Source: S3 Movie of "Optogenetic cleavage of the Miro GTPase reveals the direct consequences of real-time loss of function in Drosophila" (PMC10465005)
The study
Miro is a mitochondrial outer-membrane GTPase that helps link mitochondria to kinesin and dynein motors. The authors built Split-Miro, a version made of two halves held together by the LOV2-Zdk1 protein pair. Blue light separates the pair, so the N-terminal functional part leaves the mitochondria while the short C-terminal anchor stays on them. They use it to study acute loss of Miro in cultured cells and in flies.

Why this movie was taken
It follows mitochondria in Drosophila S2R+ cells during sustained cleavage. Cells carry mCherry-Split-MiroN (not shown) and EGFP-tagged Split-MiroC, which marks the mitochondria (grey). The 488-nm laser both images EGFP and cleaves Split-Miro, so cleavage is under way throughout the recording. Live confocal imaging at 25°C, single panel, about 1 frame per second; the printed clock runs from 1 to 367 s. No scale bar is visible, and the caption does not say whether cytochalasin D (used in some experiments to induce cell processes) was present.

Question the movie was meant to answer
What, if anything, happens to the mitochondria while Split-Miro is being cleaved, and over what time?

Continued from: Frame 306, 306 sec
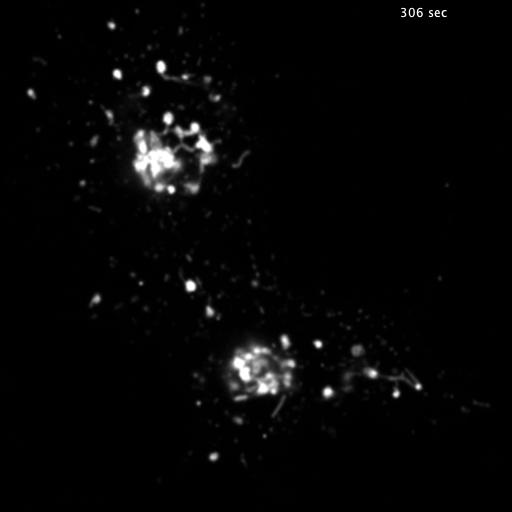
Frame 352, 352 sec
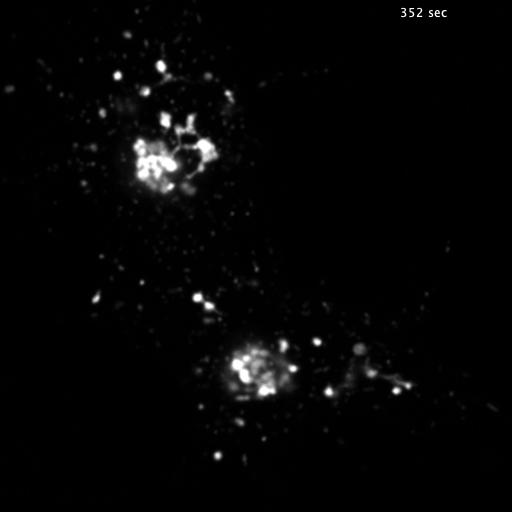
Mitochondria still travel, and probably fuse, at almost six minutes of light. Beside the upper cell's mass, the slender wavy mitochondrion shortens, runs inward and meets the outer cluster by 329 s. A long tubule then curves from that cluster by 337–344 s before shortening into a beaded tail. Dynein transport followed by fusion would explain this, though overlap is possible. The nearby ring persists while changing shape, one sphere above it is drawn into an upright prong, and its neighbour joins the network from about 314 s but looks separate at 352 s. Near the edge, a bead holds its place until about 350 s, then jumps outward within 2 s, a fast run that probably needs a motor.

Between the cells, two mitochondria draw together until they touch. In the lower cell's process, the fold is gone by 314 s and the tip creeps inward as the neighbouring bead stays put. This cell's peripheral tubule length is about a third of that at 1 s and has changed little since about 157 s. Progressive Miro loss that has run its course would give such a steady, compact state, with occasional pulls drawing out tubules that recoil again. This recording alone cannot exclude light stress.

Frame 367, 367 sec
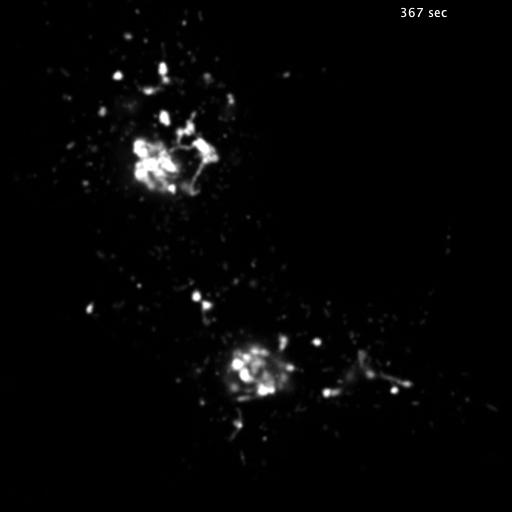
Mitochondria are still pulled, moved and linked at the end of the recording. Below the lower cell's centre, the outermost bead grows a tail inward by about 357 s. By 360–362 s it is a long tubule reaching a nearer mitochondrion, and by 367 s it has shortened into a bead with short tails, as dynein transport with probable fusion would produce.

In the upper cell, the outer cluster's tail reaches the dim body beside the central mass by about 359 s and stays joined, while the prong above stretches, then partly recoils. The bridge between two peripheral beads is lost. In the lower cell's process, the formerly hollow, round mitochondrion draws out toward the bright node by 362 s and appears joined to it, so its rounding was reversible and lasting swelling is unlikely. The process tip shoots outward near 364–365 s and withdraws.

Six minutes of light thus took the cells from extended tubules to compact mitochondria by about 157 s, after which they stayed compact. Movement fell but never stopped. In a companion recording under the same light, a cell with intact Miro kept its shapes and motion, so light alone is a less likely cause, although only one such cell can be compared here.

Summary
Motors attached through Miro and other adaptors pull mitochondria along microtubules. Membrane tension opposes that pull, and fusion and fission change connectivity. At 1 s, the lower cell's mitochondria form long, branched tubules; the upper cell already has many short ones. Tubules retract from the first seconds. Outside the central mass, the lower cell has lost about a sixth of its tubule length by 14 s, a third by 32 s, half by 96 s and two-thirds by 157 s; the upper cell loses a quarter by 32 s and half by 157 s. Both then level off, leaving rounded central clusters, beads and a few peripheral remnants. Movement falls too. The share of mitochondria that shift clearly within 9 s drops from about one in five to about one in sixteen in the lower cell by 60–100 s, and from about one in six to one in ten in the upper cell by 150–200 s. It never stops: tubules extend and recoil, some mitochondria run outward (for example 165–178 s and 229–237 s), and links still form after 300 s.

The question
Mitochondria lose their extended network and much of their motility during sustained cleavage. The loss starts within about 10 s, is fastest in the first 32 s, and is complete by about 157 s. In a companion recording, Miro's N-terminal part begins to leave mitochondria by 2 s, so the timing fits loss of Miro-dependent pulling against membrane tension. In mammalian cells, Miro1 depletion greatly represses the thin tubules that KIF5B pulls from mitochondria (PMC7478960), and cells lacking both Miros have more short, round mitochondria yet keep about 30% of microtubule-dependent runs (PMC5793800). Residual or endogenous Miro, or other adaptors, could sustain the runs seen here.

The movie itself shows the change and its timing but not the cause: cleavage is not visible and it holds no control. The EGFP signal dims by over a third, but the loss remains after correcting for that, and focus stays steady. Companion recordings help. A second Split-Miro cell also loses tubules and motion, whereas a cell with wild-type Miro under the same light keeps both. That makes light stress alone unlikely, though it is one cell, more fragmented at the start.

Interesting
1. Mitochondria round up reversibly. A sphere in the lower cell's process looks hollow at 207 s, then draws out toward the bright node by 362 s, and a comma-shaped one in the upper cell repeatedly grows tails at both ends (207–229 s). This could reflect transient motor grip rather than lasting swelling; I am moderately sure. Test: repeat with kinesin-1 or dynein depleted, alongside a membrane-potential dye.

2. The loss is uneven. A tubule and bright node persist in the lower cell's process while most radial tubules disappear within a minute or two, and the upper cell stays mobile longer. A stable microtubule bundle or Miro-independent tether could hold the process tubule; cells may also differ in how much Miro is cleavable. This is a guess. Test: image microtubules together with mitochondria, and compare the rate of loss with the Split-Miro level and with endogenous Miro removed.

3. Upper-cell mitochondria form a ring by about 173 s that lasts, changing shape, to at least 346 s, and new links appear after 300 s. Fusion may continue despite reduced pulling; confidence is low to moderate, because overlap can mimic fusion. Test: follow spread of photoactivated matrix GFP, with and without the Drosophila mitofusin Marf.

